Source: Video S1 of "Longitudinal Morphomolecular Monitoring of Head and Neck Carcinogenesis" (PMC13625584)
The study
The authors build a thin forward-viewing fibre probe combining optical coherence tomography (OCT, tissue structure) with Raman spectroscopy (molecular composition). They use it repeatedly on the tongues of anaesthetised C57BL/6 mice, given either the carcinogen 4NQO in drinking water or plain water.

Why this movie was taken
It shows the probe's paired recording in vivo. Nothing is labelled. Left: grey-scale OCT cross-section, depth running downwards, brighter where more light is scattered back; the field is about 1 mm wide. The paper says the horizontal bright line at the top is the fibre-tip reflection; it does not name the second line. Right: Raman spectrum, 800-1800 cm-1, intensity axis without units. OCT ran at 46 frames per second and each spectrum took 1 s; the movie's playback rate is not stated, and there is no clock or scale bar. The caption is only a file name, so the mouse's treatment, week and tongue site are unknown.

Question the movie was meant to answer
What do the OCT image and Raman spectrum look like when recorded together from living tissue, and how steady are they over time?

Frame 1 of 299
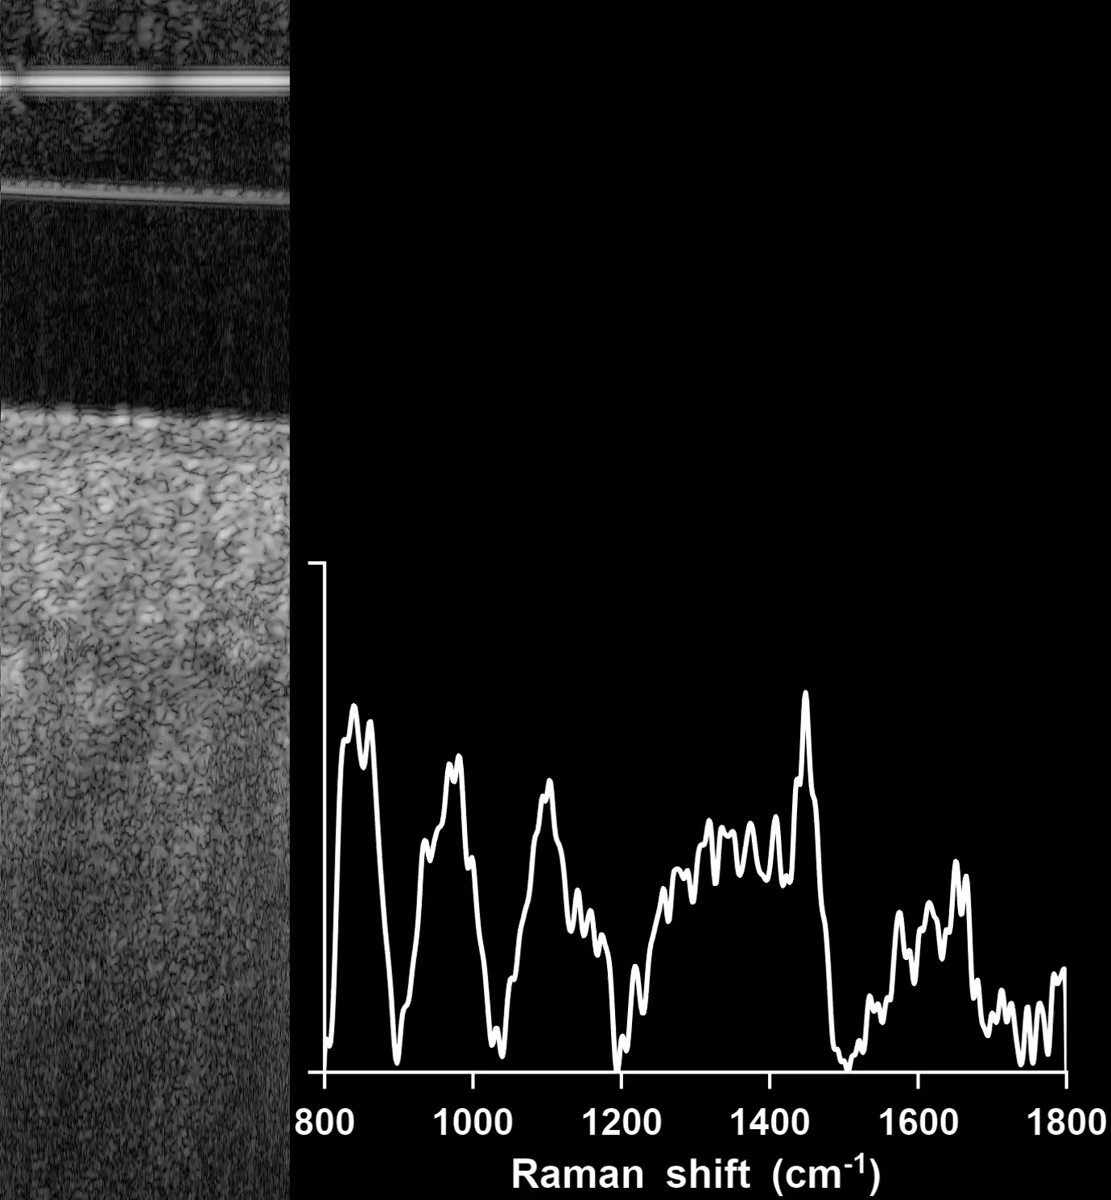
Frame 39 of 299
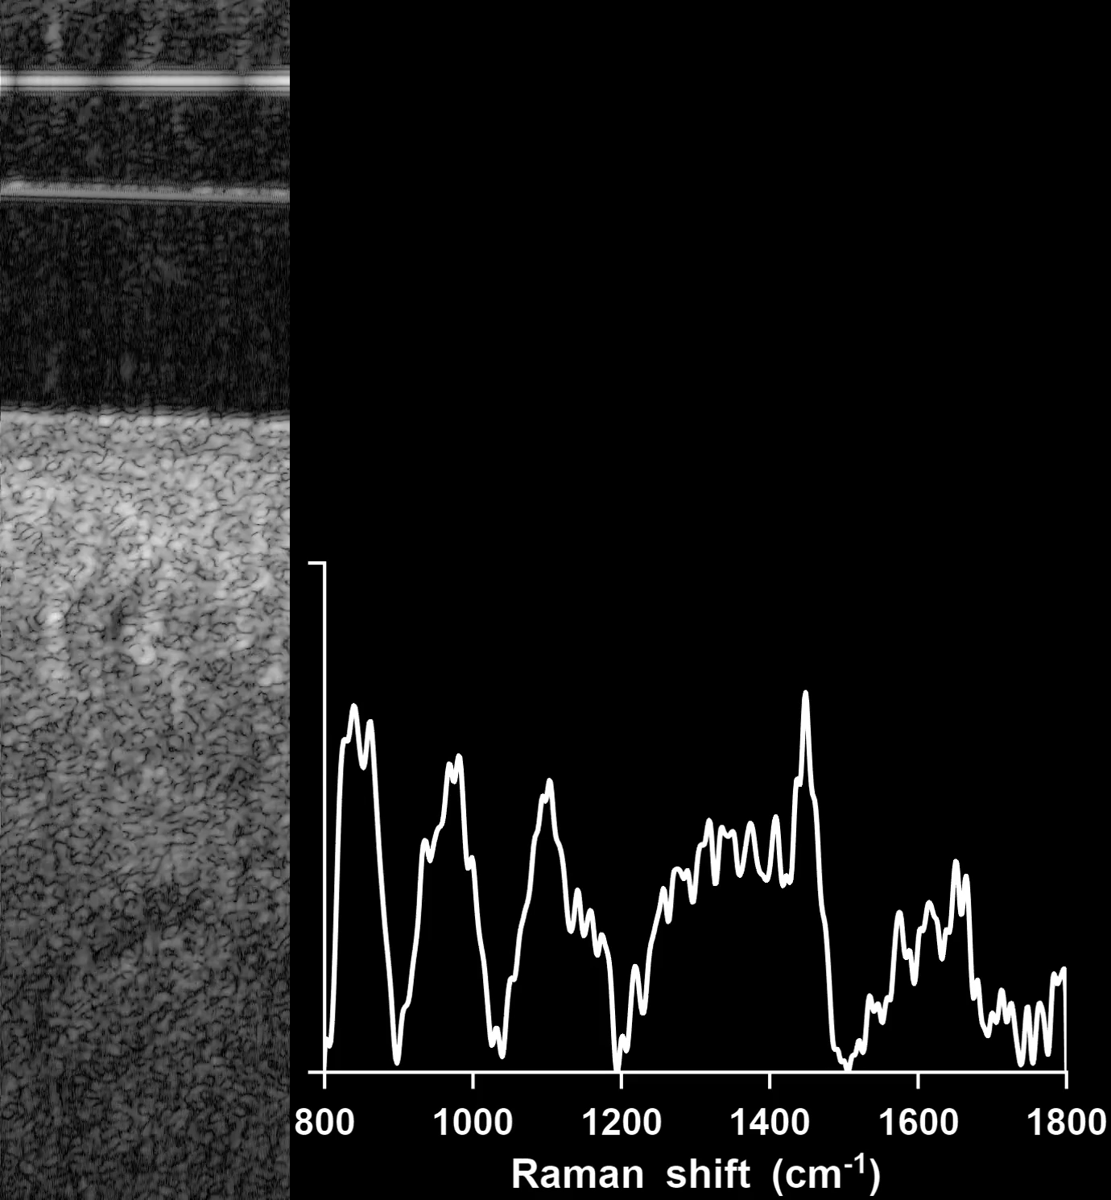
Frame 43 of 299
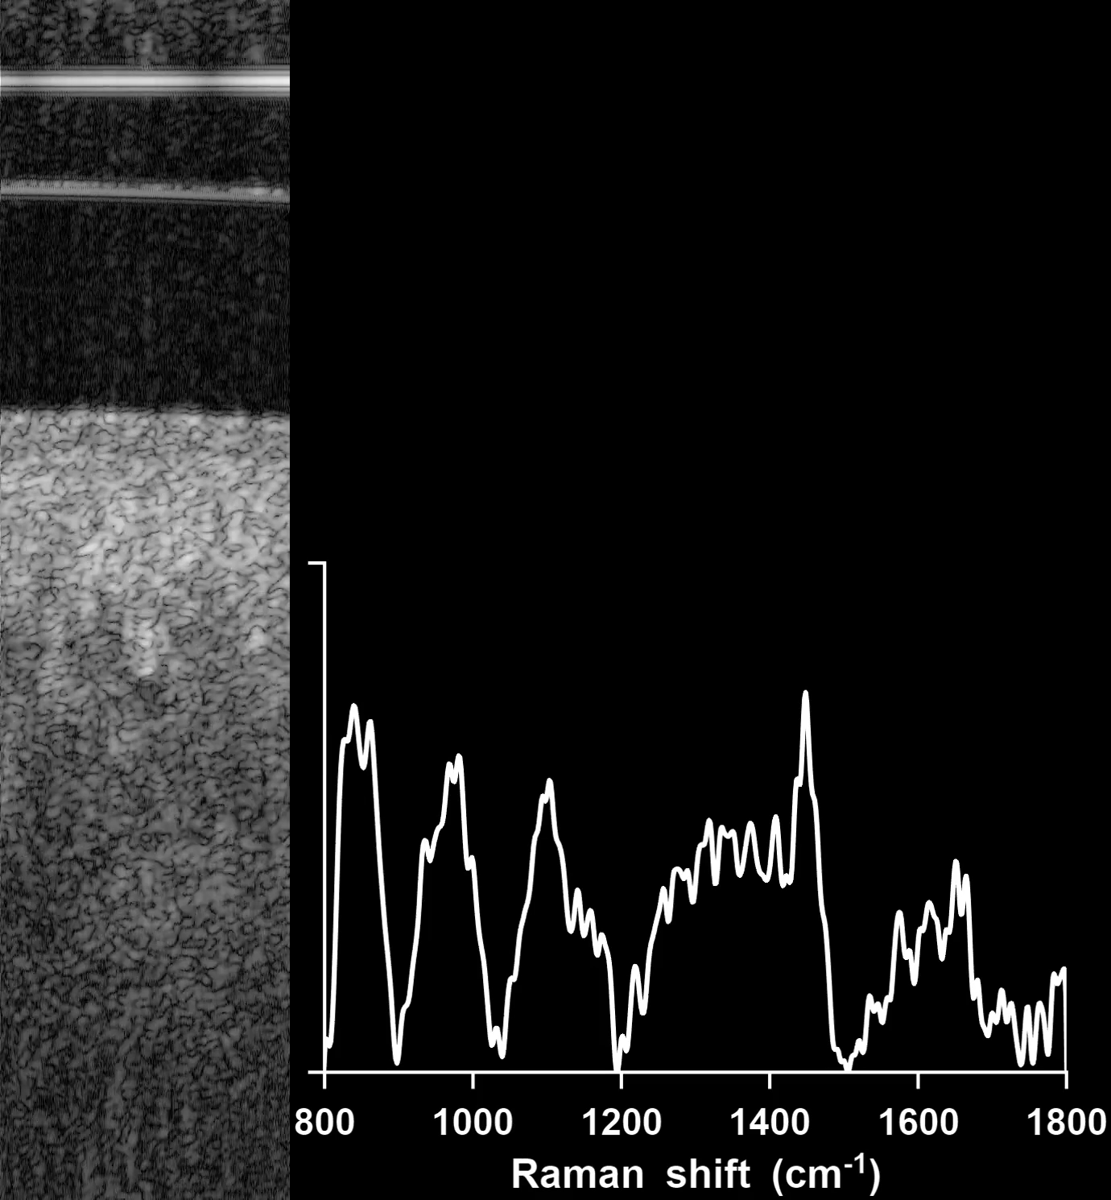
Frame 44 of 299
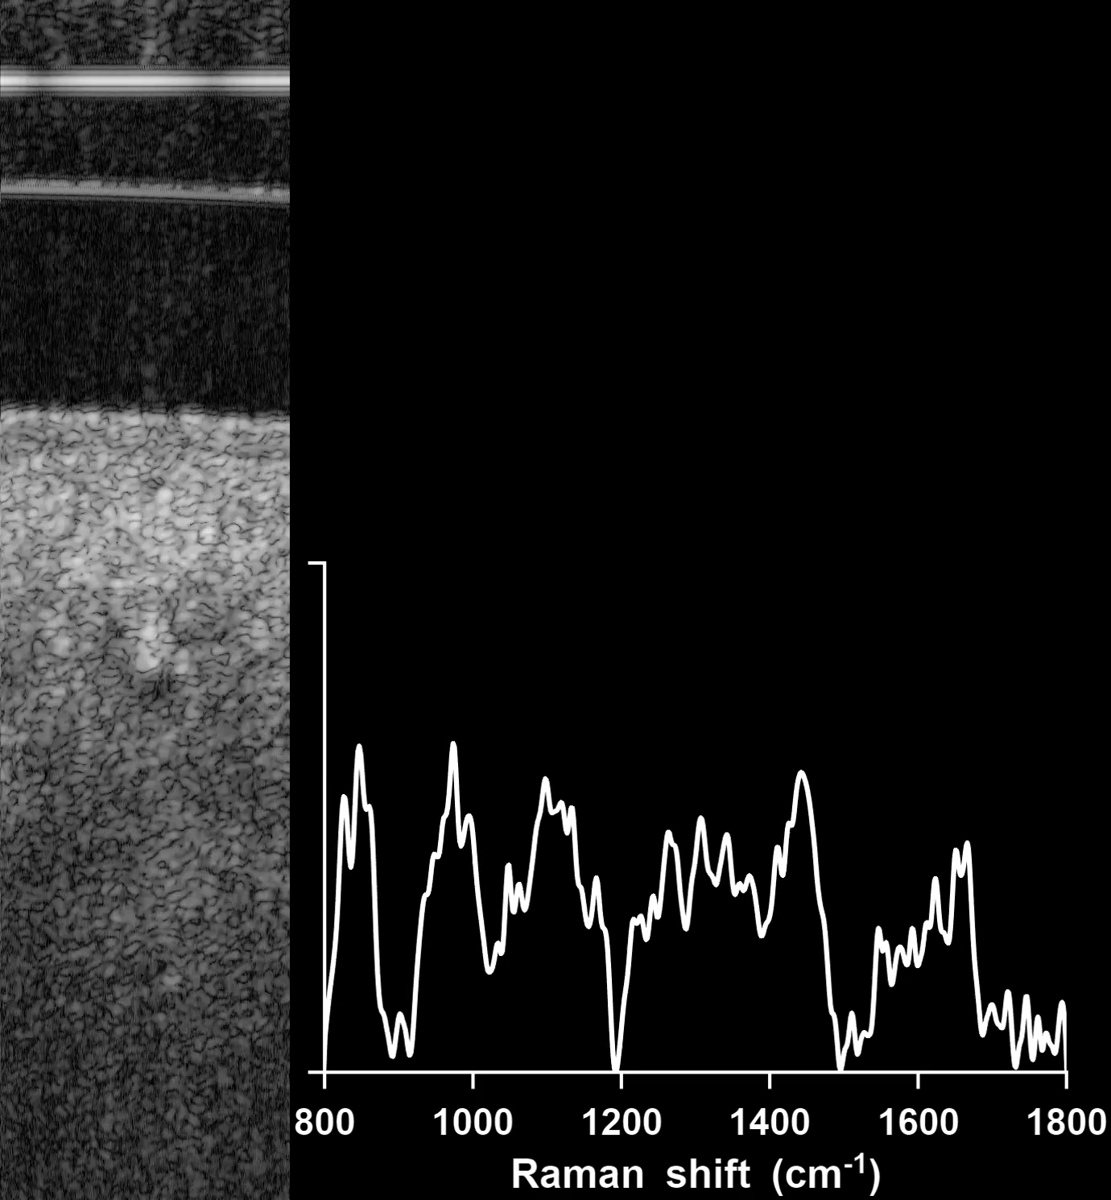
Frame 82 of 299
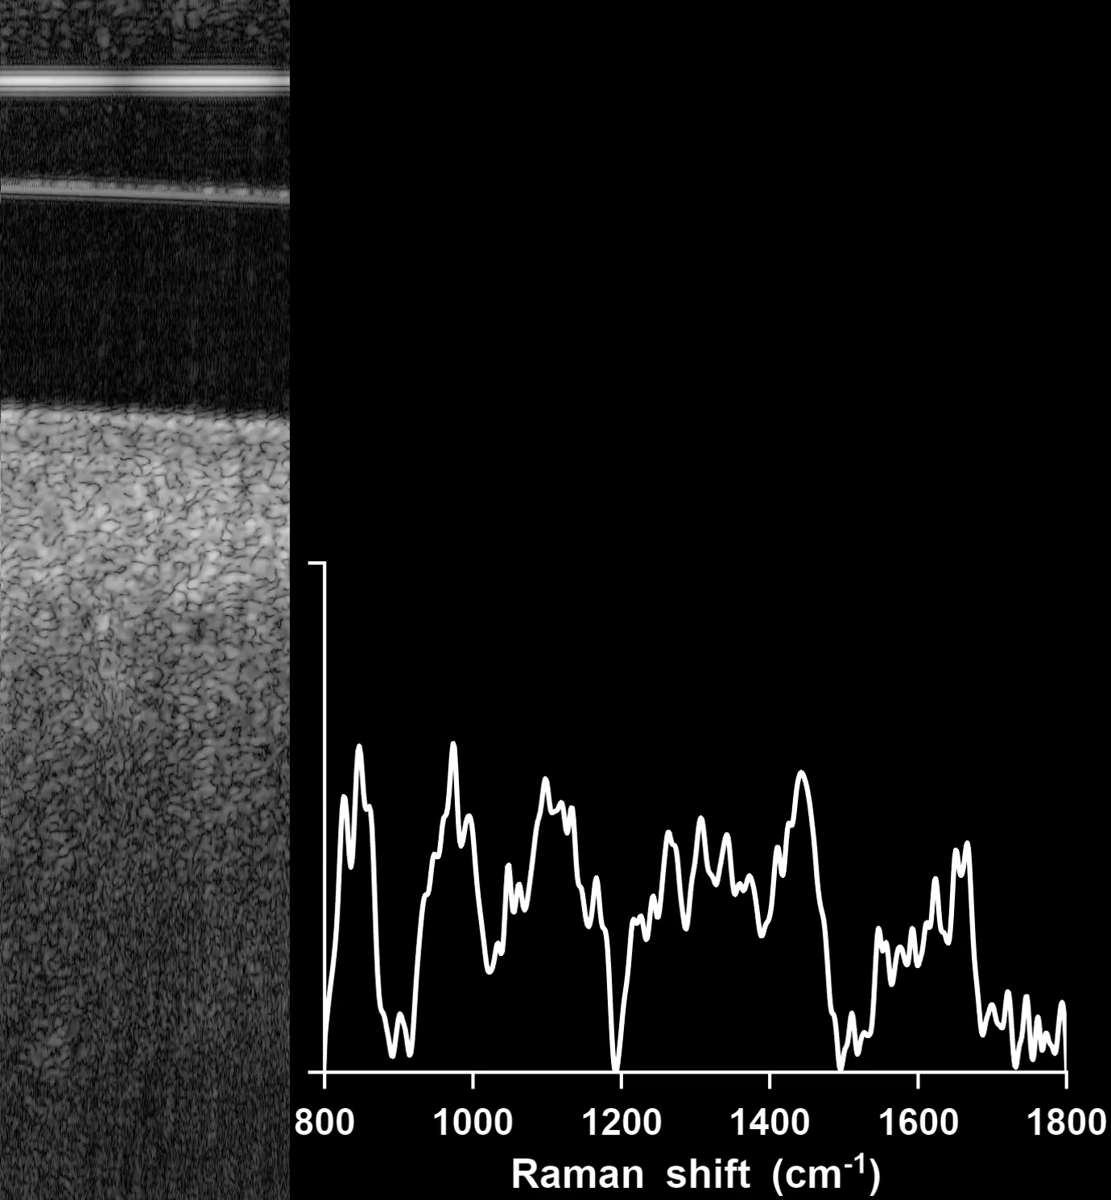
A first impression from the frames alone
The five deep jolts fit a skipped beat of about 20 frames, which revises the 'no single rhythm' reading. Seen: fine depth streaking of deep tissue in bursts at frames 1-5, 24-26, 82-85, 122-127 and 166-169, while the tissue above keeps coarse speckle. Arithmetic on the burst centres (3, 25, 83.5, 124.5, 167.5): beats 0, 1, 4, 6 and 8 of a period near 20.4 frames fit all five within about 1.5 frames. At 42-46 frames per second that is about 2.1-2.3 Hz, or 124-135 per minute. Inference: a breathing or swallowing-type rhythm whose weaker beats do not streak the image would look irregular. The period was chosen after the fact from five events, so confidence is low. Twice this period is also close to the 42-frame Raman interval, so an instrument cause is a real rival.

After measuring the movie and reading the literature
Tongue jolts real; regular skipped beat not shown
Five brief jolts deep in a scanned mouse tongue are real motion, but the proposed regular beat with skipped beats fails its own test (1 of 4 missed beats found), and breathing is only the likeliest of several untested causes.

No breathing trace, muscle recording, laser-off run or second movie exists, so no cause can be tested directly here; the cause below is inference.

The motion itself is secure. An anaesthetised mouse's tongue, in contact with a fibre probe, gives five short episodes (5 of 5 claimed) in which the deep OCT image breaks into fine vertical streaks. Lateral speckle correlation in deep tissue drops from 0.25 to near zero, while no frame changes comparably in the shallow layer. Axial grain and brightness barely change, and the fixed window lines show no consistent response. Tissue moving beneath mucosa pinned to the window would explain this, but a clear jump of a structure is seen in only one burst, frames 23-26.

The proposed 20-frame rhythm fails. All five centres fit within 1.4 frames, but a period picked afterwards does so in 2-9% of random trains. Of four predicted missed beats one is found, near 64; jointly p=0.22. Injected streaks show that full- or half-width beats would have been detected at the others; narrower ones might not. A 20-frame spectral line came from the bursts and vanished when they were masked.

The second line's steady oscillation fits 50 Hz mains sampled at 46.1 frames per second, with no break at six testable spectrum changes. The gaps are then 0.48, 1.27, 0.89 and 0.93 s. The last two match variable isoflurane breathing, making breaths my leading cause at 45%. Against it: two gaps so alike occur by chance in 12% of trains, only 4 of 8 comb times carry a burst, one burst lies off the comb, and none follows frame 170 although large ones would have been detected. A twitch or handling jolt is nearly as likely (30%).

Three of five bursts end as a new Raman spectrum appears, with p=0.001 if burst times were independent. This counts for an instrument cause, but four of seven spectrum changes lack a burst just before them, one burst is mid-cycle, and shallow tissue in the same lines is unaffected. I give it 12%. A heartbeat-like comb at 367 per minute is separate.

The source paper already reports cardiac motion and motion blur, and gates averaging by decorrelation. What remains is the timing and depth onset of five bursts in one movie. No figure could be opened. This is ordinary motion, of low interest.

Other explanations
1. Twitch, swallow, tweezer or operator jolt, about 30%. For: irregular first gaps, all bursts before the site shifts, tongue held by tweezers. Against: last two gaps nearly equal (weak, 12% by chance).
2. Raman or acquisition cycle (42 frames), about 12%. For: 3 of 5 bursts end at a new spectrum (86, 128, 170); if burst times were independent this has p=0.001, though chosen after the fact and overstated if bursts themselves repeat every 41-43 frames. Against: 4 of 7 spectrum changes (44, 212, 253, 295) have no burst just before them; burst 24-26 is mid-cycle; fixed lines and shallow tissue in the same A-lines do not respond consistently; no missing frames at the 6 testable changes.
3. A 20.4-frame rhythm with weak beats, about 6%. For: 5 of 5 centres fit, p 0.02-0.09 post hoc; dip at 64. Against: 1 of 4 missed beats, no line once bursts are masked. Beats too weak or too narrow to streak half the width are not excluded.
4. Heartbeat alone, about 3%. A comb at 367/min is present with bursts masked (score 0.099, permutation maximum 0.066), far faster than the bursts. That rate lies below the usual 400-600/min, so the cardiac label is inferred.
5. Other, about 4%.

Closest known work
Nearest: PMC13625584 (source, opened): same recordings; already reports cardiac motion, motion blur and decorrelation gating. Left as new: only the timing and depth onset of five bursts in one movie. PMC6154312 (opened): snatched, variable breaths and motion in isoflurane mice; MRI, not tongue. PMC4858227 (opened): 75-97 breaths/min under isoflurane; no motion imaging. PMC8493718 (opened): C57BL/6J breathing rises to about 259/min at sub-anaesthetic isoflurane, so rate does not identify breathing. PMC13104790 (opened): OCT in isoflurane C57BL/6J mice recovers heart rate and says heavy breathing causes artefacts; eye. PMC7490763 (opened): OCT speckle decorrelation shows pulse and a likely respiration peak in human skin. PMC3728022 (opened): inspiratory genioglossus EMG in urethane mice; no OCT. PMC8884237 (abstract only): decorrelation used to measure out-of-plane motion with a forward-viewing OCT probe.

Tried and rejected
(a) A 20.08-frame line in the full decorrelation trace disappeared when bursts were masked. (b) Duplicate or dropped frames: no duplicates; continuous line phase at 6 testable changes. (c) Loss of signal: brightness largely unchanged. (d) Window or scanner jolt: no consistent burst response of fixed lines; their 11.9-frame oscillation runs throughout. (e) Before/after displacement as a burst-specific sign: non-burst controls at 48 and 95 also shift, so not used as proof. (f) One 41-42-frame cycle for all five: the burst at 25 misses by 16-18 frames, and 4 of 8 comb times lack a burst. (g) My earlier 65% for breathing: lowered after a check.

